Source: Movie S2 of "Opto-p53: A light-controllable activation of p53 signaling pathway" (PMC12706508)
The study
The authors split human p53 into an N-terminal fragment with the transactivation domain (p53NT, fused to CRY2) and a C-terminal fragment with the DNA-binding domain (p53CT, fused to CIBN). Blue light makes CRY2 and CIBN bind. They test what this does in living HCT116 human cells.

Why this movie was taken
It tests the tool with a transcriptional reporter. The cells stably carry a p53-responsive element from the CDKN1A promoter driving mScarlet-I with a nuclear localisation signal, shown in grey; its brightness is used to estimate p53 transcriptional activity. Fragments were introduced by transient transfection. Three panels, labelled left to right: p53NT+p53CT, p53NT alone, p53CT alone. Wide-field microscopy, one image every 15 min for 24 h, under continuous blue light ("+Light"). The clock starts at 00:00, apparently h:min; labels and clock are absent from the last frame. Scale bar length is not stated for the movie (10 µm in the matching figure).

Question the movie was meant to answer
Does reporter signal in the nucleus change over time under blue light, and does this differ between cells with both fragments and cells with only one?

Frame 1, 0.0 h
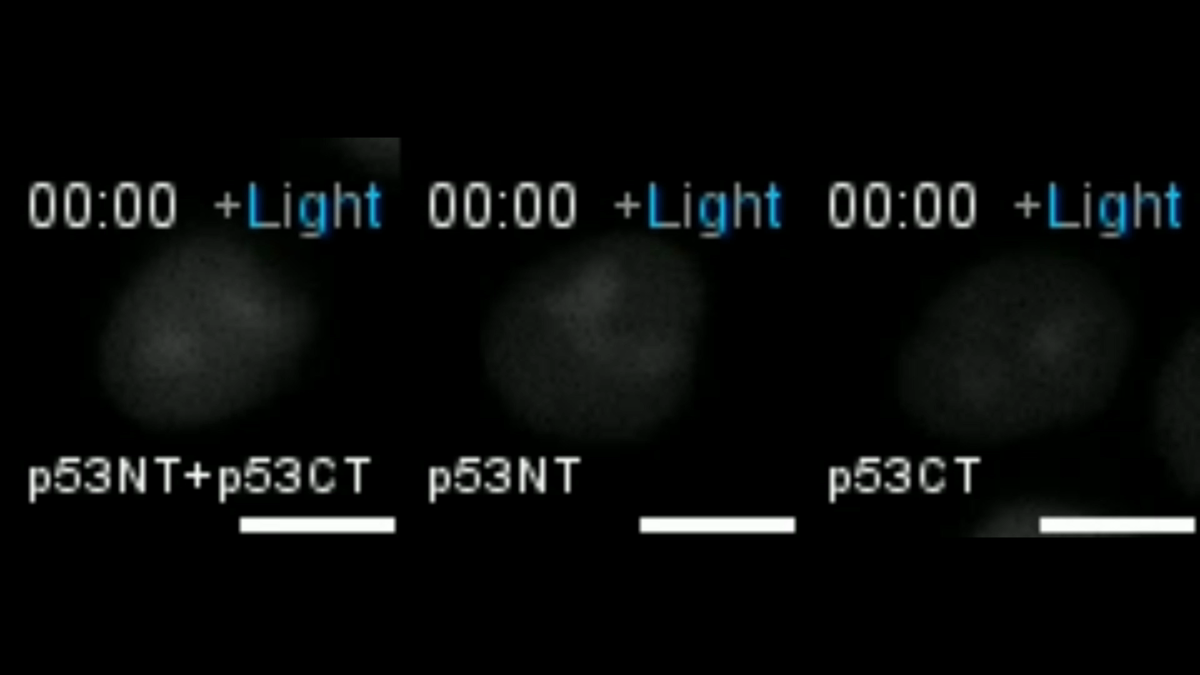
P53 drives transcription by joining two jobs in one protein: its DNA-binding domain, working as a tetramer, grips response elements such as the one in the CDKN1A (p21) promoter, while its N-terminal transactivation domain recruits coactivators and the transcription machinery. Here the two jobs are separated. p53CT-CIBN should be able to find the site but not activate it well, and p53NT-CRY2 should activate but have no way of reaching the DNA. Blue light makes CRY2 bind CIB1 in under a second in other work (PMC10656424), so cells with both fragments could rebuild an activator at the promoter. The single-fragment cells test whether either half, or light itself, suffices. The p53NT cell tests one thing more: in the study's companion movie p53NT gathers into many nuclear clusters within 5 min of blue light, so clustering without DNA binding is part of this control. The reporter should lag behind binding, because mScarlet-I must be transcribed, translated, folded and imported, and as a stable protein it would report accumulated output rather than momentary p53 activity.

At the start of the clock, all three cells hold only a low level of reporter, concentrated in the nucleus by its NLS, with brighter patches that may be nucleoli. The levels are not identical: the two-fragment nucleus is nearly twice as bright as the p53CT nucleus, with p53NT between them, although its smaller size brings its total close to that of p53NT. This basal output could be leakiness, cell-to-cell variation or endogenous p53, which occupies the p21 promoter in wild-type HCT116 cells (PMC3713036). Each cell is therefore best compared with its own start.

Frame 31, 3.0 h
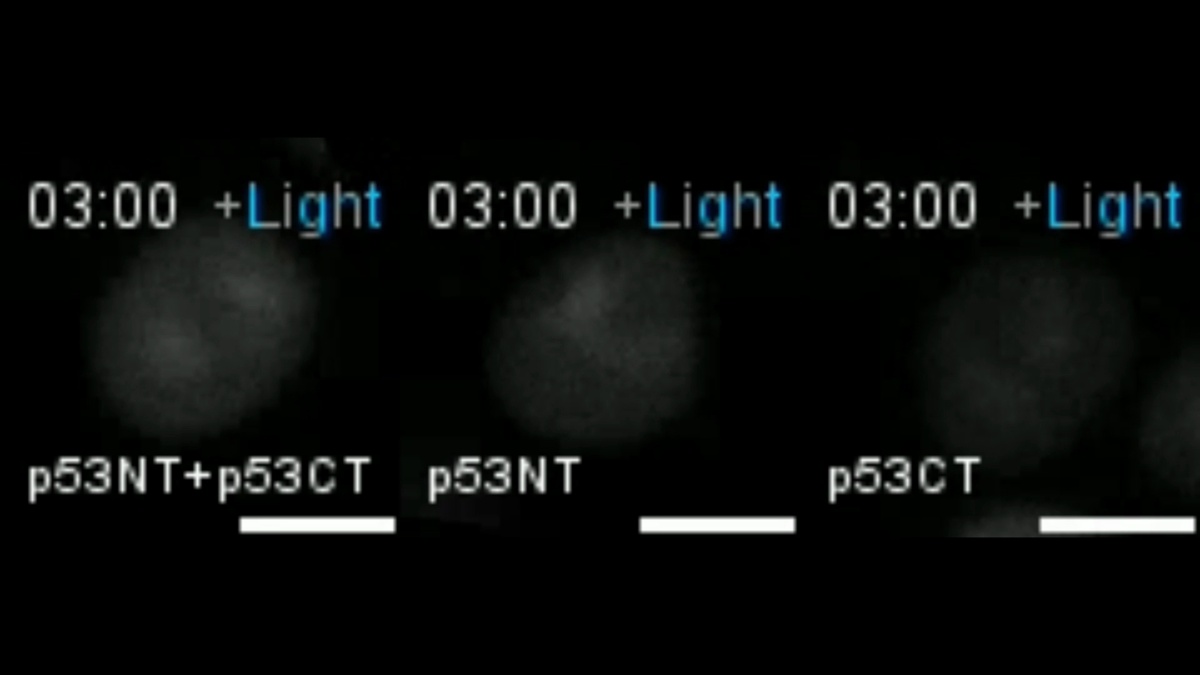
The cell with both fragments has probably just begun to add reporter, although its nucleus hardly looks brighter. Nuclear mScarlet-I is only slightly above its level in the first hour, but the nucleus has broadened by about a sixth without dimming. A fixed pool spread over a wider area should become fainter, so the total has grown by roughly a quarter since the first half hour, with the gain starting at about 2 h. A small focus or shape change could contribute, so this is an early hint rather than a clear response. Light-driven CRY2-CIBN pairing should have been established long before, and mScarlet-I matures in about 36 min (PMC7001971), so folding alone is unlikely to explain the delay. More probably, activators must first collect on the promoter and new mRNA and protein must build up against the existing pool.

The single-fragment cells show no comparable gain. After a small early increase shared by all three cells, p53NT holds its total steady; the p53CT nucleus looks slightly fainter, but its total also hardly changes. Three hours of blue light has therefore not produced a visible endogenous p53 response in these cells, and the two-fragment cell is only starting to separate from them.

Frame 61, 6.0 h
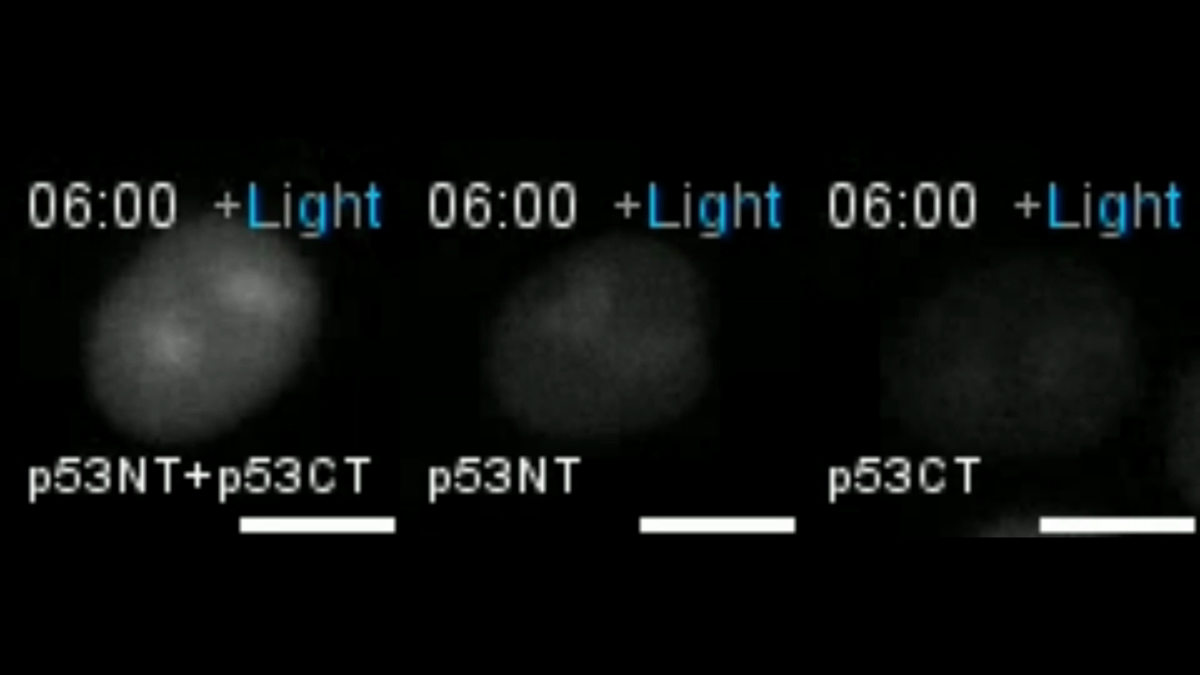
The cell with both fragments is now clearly making reporter faster than it loses it. Its nuclear mScarlet-I climbs steadily from soon after 3 h and nearly doubles by 6 h with little change in nuclear size, while neither single-fragment cell rises at anything like this pace. This fits light-paired p53NT and p53CT acting together as an activator at the CDKN1A element. The gradual climb is what a stable protein would show as it is continually translated and imported, so promoter activation probably began well before the obvious brightening.

The two brighter patches, probably nucleoli, gain signal in step with the nucleoplasm. They are unlikely to be sites of reporter transcription: the reporter is translated in the cytoplasm, basic sequences often carry proteins to nucleolar RNA in other work (PMC2668802), and p53NT itself spares nucleolus-like regions in the study's companion movie.

The p53NT cell gains about a tenth in total reporter, a slow drift that basal synthesis could supply. The p53CT nucleus dims only because it broadens by nearly a fifth: its total stays level or rises slightly, so there is no sign that bleaching, or p53CT interfering with endogenous p53, is removing reporter. Blue light alone therefore does not explain the steep rise, though this is one cell per condition.

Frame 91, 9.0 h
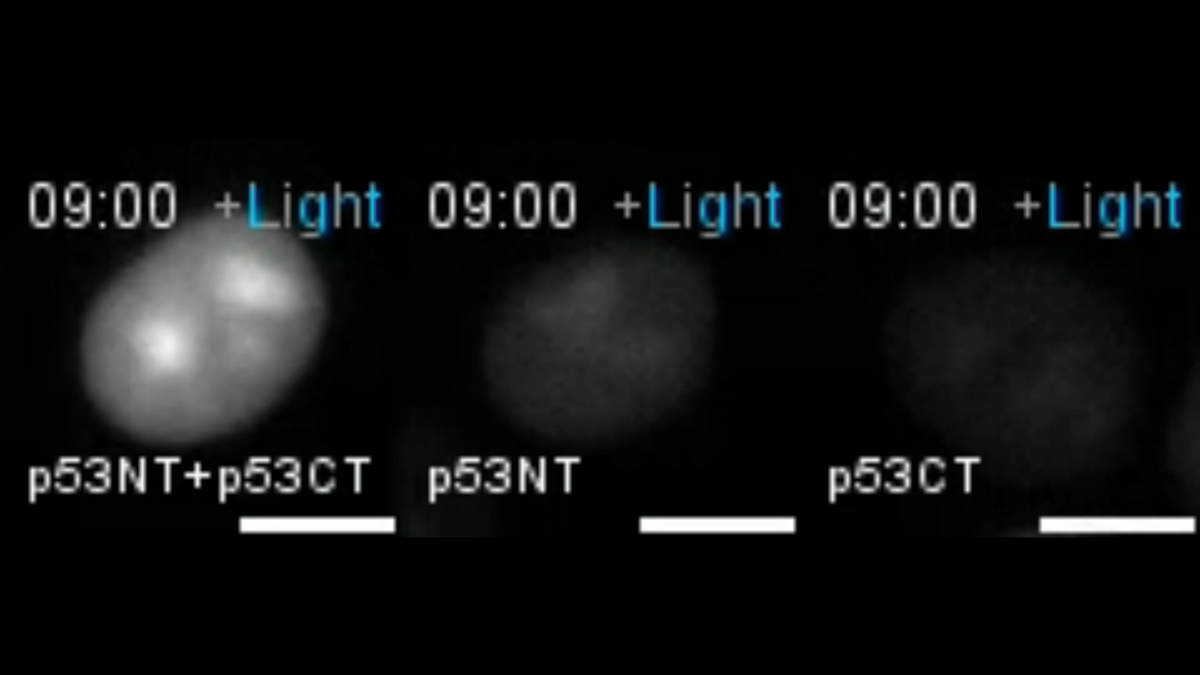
The cell with both fragments keeps producing reporter faster than it loses it, and accumulation is now at its steepest. Its total nuclear mScarlet-I about doubles over the interval, with the fastest gain around 7.5-8.5 h, while the nucleus widens slightly, so the gain reflects new protein rather than compaction. About six hours of continuous accumulation suggests sustained promoter activity under light, although long-lived mRNA could contribute. A stable reporter would keep climbing even at a constant transcription rate, so the rise need not mean that p53 activity is still increasing.

From about 8 h, the probable nucleoli brighten slightly more than the nucleoplasm and look more compact, and a faint third patch emerges by 9 h. More NLS-tagged reporter may be binding there; nucleolar reshaping or a focus shift could also sharpen them.

The single-fragment cells also gain reporter, but slowly. p53NT adds about a sixth over these three hours. The p53CT nucleus stays faint without fading further; it widens a little at steady brightness, so its total rises by roughly a tenth. Basal promoter output in growing cells could account for both. The widening gap strengthens the case that strong activation needs both halves.

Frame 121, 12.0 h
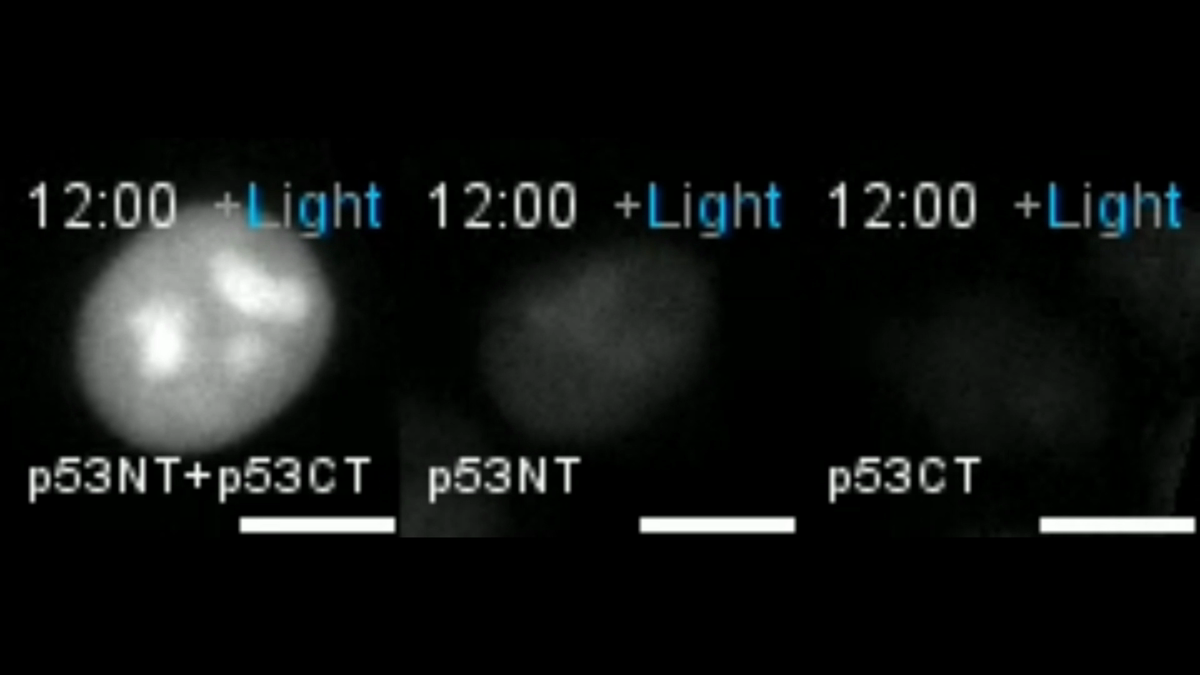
The cell with both fragments is still adding reporter on balance. Nuclear mScarlet-I rises by about a quarter in the nucleoplasm while the nucleus broadens by about 15%, so neither compaction nor a fixed pool can explain the gain. About nine hours of net accumulation fits sustained output from the light-paired halves. The third probable nucleolus becomes distinct and the two larger ones fill out, consistent with more NLS-tagged reporter binding there. Their centres have reached display white, so their further gain is understated.

The p53CT cell has probably divided. Its nucleus shrinks and its brighter patches fade at about 10-10.25 h, then reporter loses its boundary and spreads at 10.5 h, as expected when nucleoli disperse and the nuclear envelope breaks down. The cell rounds into a compact ball at 10.75 h, and two separate bodies are present by 11 h. The one that stays in view forms a smaller nucleus by 11.5 h holding close to half the reporter the nucleus had before, as expected for one of two daughters. Focus loss with a neighbour moving in is less likely, since the second body is cut off by the edge but the halving is abrupt and lasting. This fall is therefore sharing, not lower promoter activity. The p53NT nucleus stays intact and levels off modestly above its starting reporter level, so it remains the cleaner single-fragment comparison.

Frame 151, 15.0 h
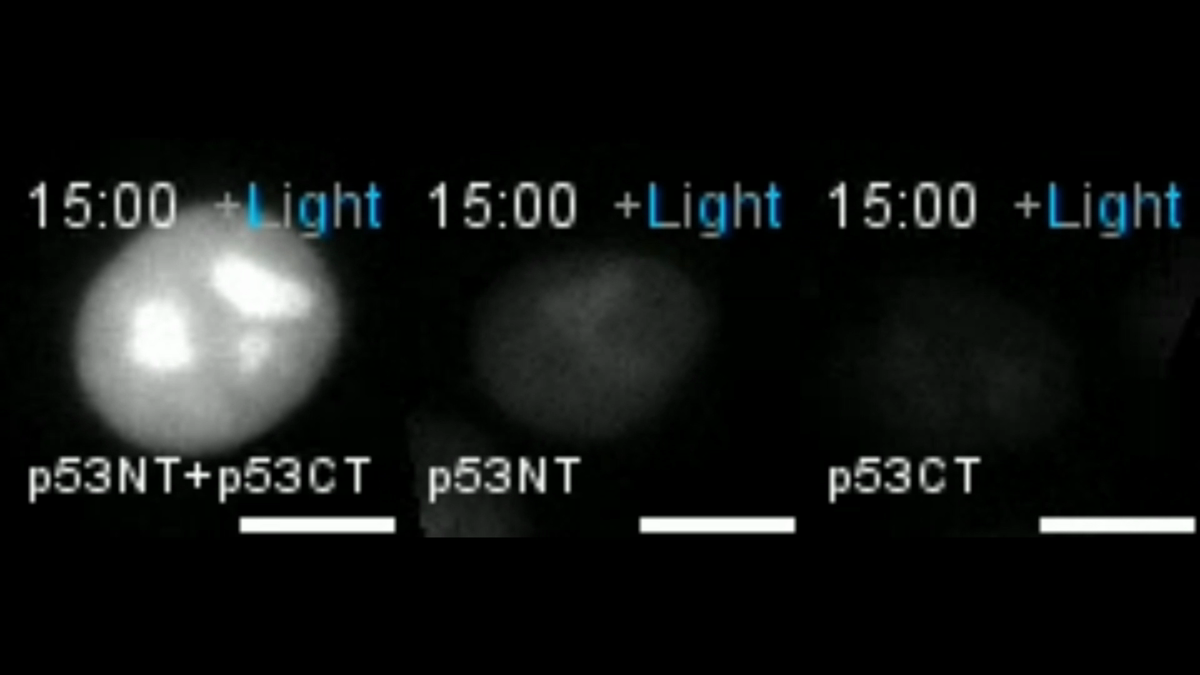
The cell with both fragments is still gaining reporter, but accumulation has slowed. Its nucleoplasm brightens by only about 8% between 12 and 15 h, against about 25% in the three hours before, while the nucleus widens slightly. Turnover and bleaching of a now large pool could be catching up with steady synthesis, or promoter output may be falling; MDM2, itself a p53 target, binds p53's transactivation domain and could be restraining p53NT, but that is a guess. The nucleoplasm is now the better readout, because the two large probable nucleoli are saturated and their apparent growth may partly be saturation spreading outward. The third becomes brighter and more compact, consistent with continued reporter binding there.

This cell has not divided in 15 h. Restored p53 activity could also induce endogenous p21 and hold the cell cycle, but the p53NT cell has not divided either, so this is not evidence of arrest.

The p53NT nucleus holds its modestly raised level without further gain. The faint p53CT nucleus regains a slightly clearer, broader outline, as a daughter nucleus expanding in G1 might, while the neighbouring faint body largely leaves view. Its total reporter stays about where division left it, so p53CT still shows no activation.

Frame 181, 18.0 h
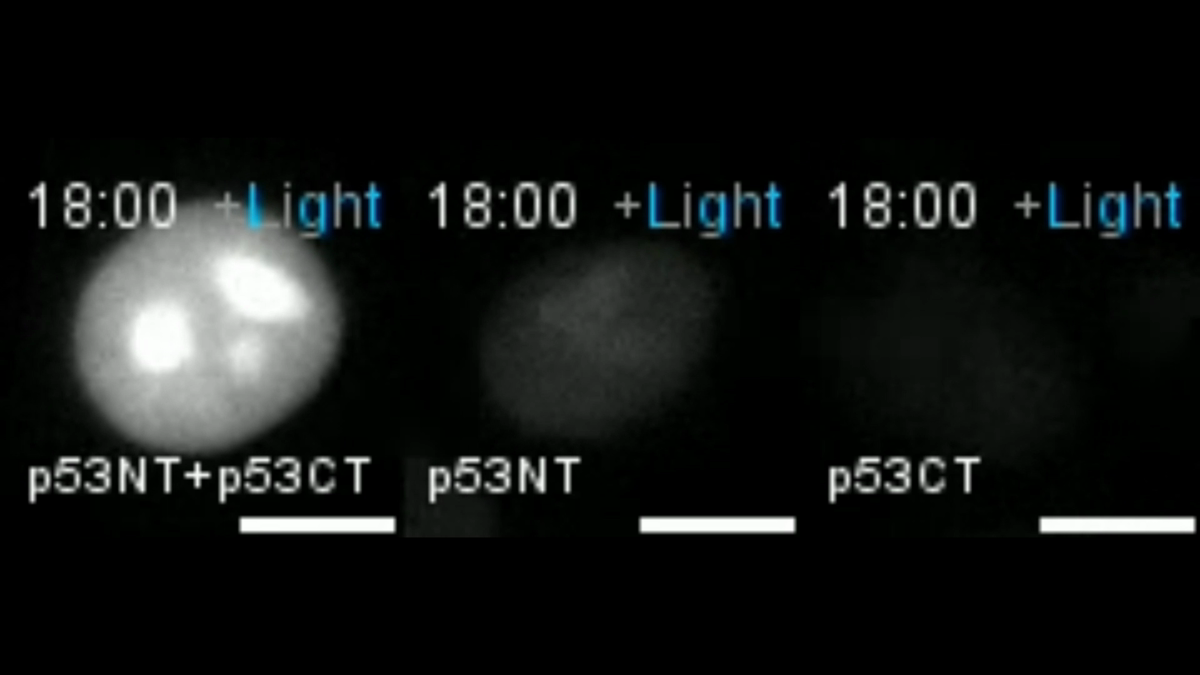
The cell with both fragments holds a high reporter level with little net gain. Its nucleoplasm brightens by about 7% to 16.5-17 h, then dims back to its 15 h level by 18 h. Its outline changes the opposite way, drawing in and then widening, and the summed nuclear signal stays nearly level. The rise and fall are therefore more likely changes in nuclear shape or focus than a burst and loss of synthesis. Synthesis may be close to balance with turnover and bleaching, although saturated nucleoli could hide a slow gain. A plateau in a stable reporter does not mean transcription has stopped.

The two large probable nucleoli become smoother and rounder. The third brightens until about 16.5-17 h, then becomes dimmer and more diffuse together with the nucleoplasm, so a focus change, with some nucleolar movement in depth, is a better explanation than loss of promoter activity.

The p53NT nucleus also dims for a time, at about 16-17 h, as it widens, and recovers by 18 h; its total does not fall. The p53CT daughter nucleus becomes harder to see as it expands by about a fifth, but it keeps the same total reporter. Neither half alone raises the promoter's output noticeably here, and neither pool is visibly eroding.

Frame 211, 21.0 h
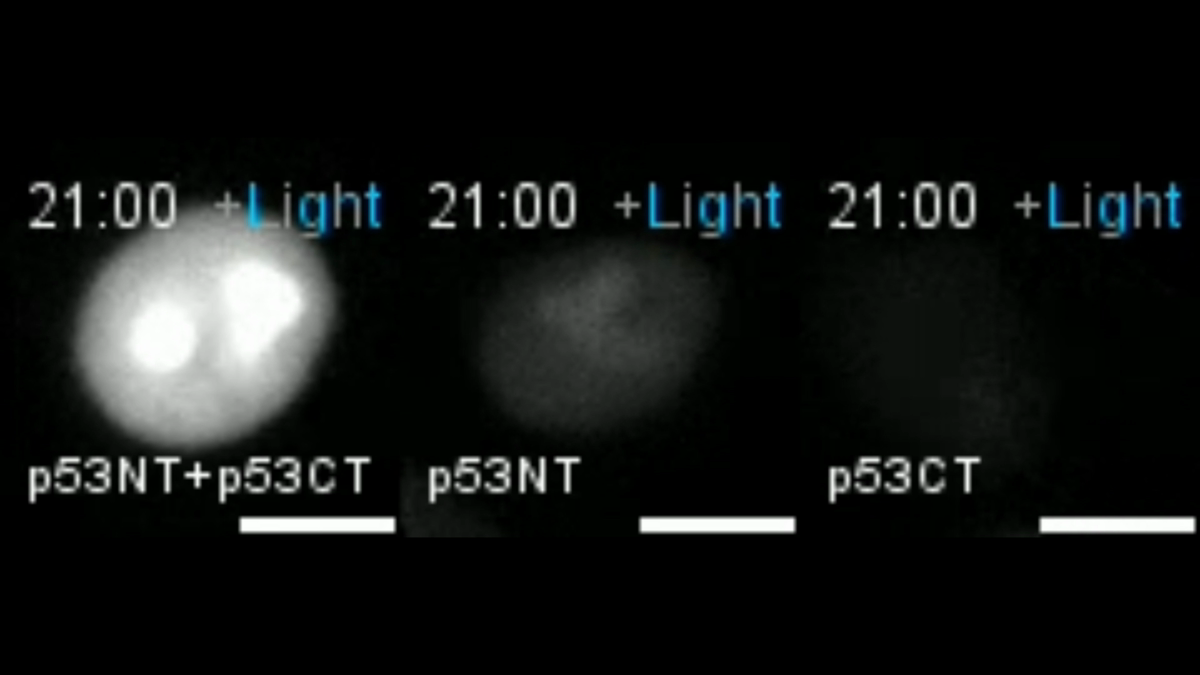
The cell with both fragments keeps its high reporter level and may be adding a little more. Its nucleoplasm brightens by about 16%, most clearly by 20 h, but its outline shrinks by about 7%, so roughly half of the change could be compaction or focus. The remainder fits slow continued synthesis under light, though saturated nucleoli prevent an exact balance.

The third probable nucleolus regains brightness by 18.5-18.75 h, which favours movement or focus over loss as the cause of its earlier dimming. It seems to touch its larger neighbour at 18.75 h, shows a narrow gap at 19 h, and is bridged to it from 19.25 h; from 19.5 h the two form one wedge-shaped body that persists to 21 h. Human nucleoli fuse like viscous droplets, with a neck visible for minutes and rounding that takes hours (PMC6879204), so this is probably coalescence, though saturation or overlap in depth could hide a remaining gap. It is not a readout of p53 activity.

The p53NT cell now gains reporter too, by about a tenth at nearly unchanged nuclear size. This slow late gain is far short of the two-fragment response; basal synthesis, a mild endogenous p53 response to prolonged light, or p53NT drawing MDM2 away from endogenous p53 could supply it. The p53CT nucleus remains very faint but keeps its small total.

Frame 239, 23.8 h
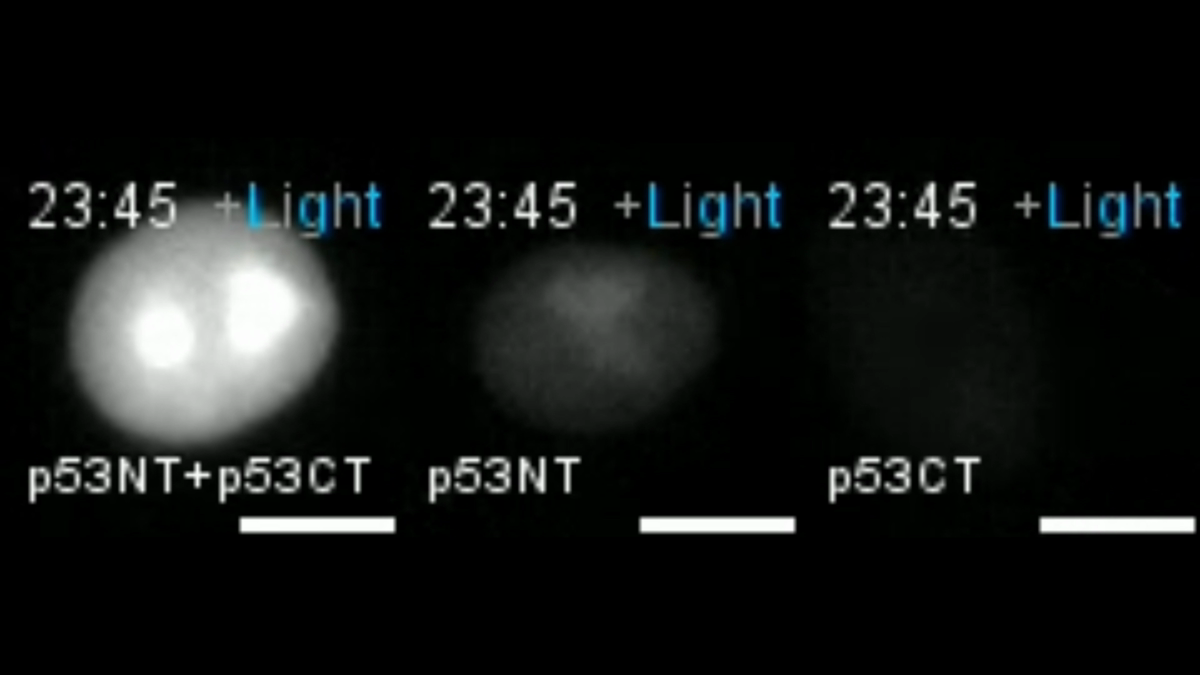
The cell with both fragments ends the day holding its high reporter level. Its nucleoplasm dims by about 8% around 22 h and recovers by 23.5 h, while the summed nuclear signal stays within a few percent, so this is probably shape or focus and synthesis is about keeping pace with loss. Whether promoter output is constant or declining cannot be read from a stable protein.

The wedge-shaped probable nucleolus draws in its narrow end, mostly by about 22 h, and stays a shorter, blunter body without separating again. Surface tension would pull a newly fused droplet together this way over hours, which strengthens the case for coalescence. The brief dimming also shrinks the saturated outlines, so part of the shortening may be apparent.

The p53NT nucleus continues its slow gain and now holds about 1.6 times the reporter it had in the first half hour. The p53CT daughter nucleus is very faint because it has expanded; its small total is not falling. A strong rise therefore appears only with both halves, where total reporter has grown at least eightfold, and this fits reconstitution of p53 activity. But this is one cell per condition, fragment expression is not shown, and without a dark control the movie cannot prove that pairing required light.

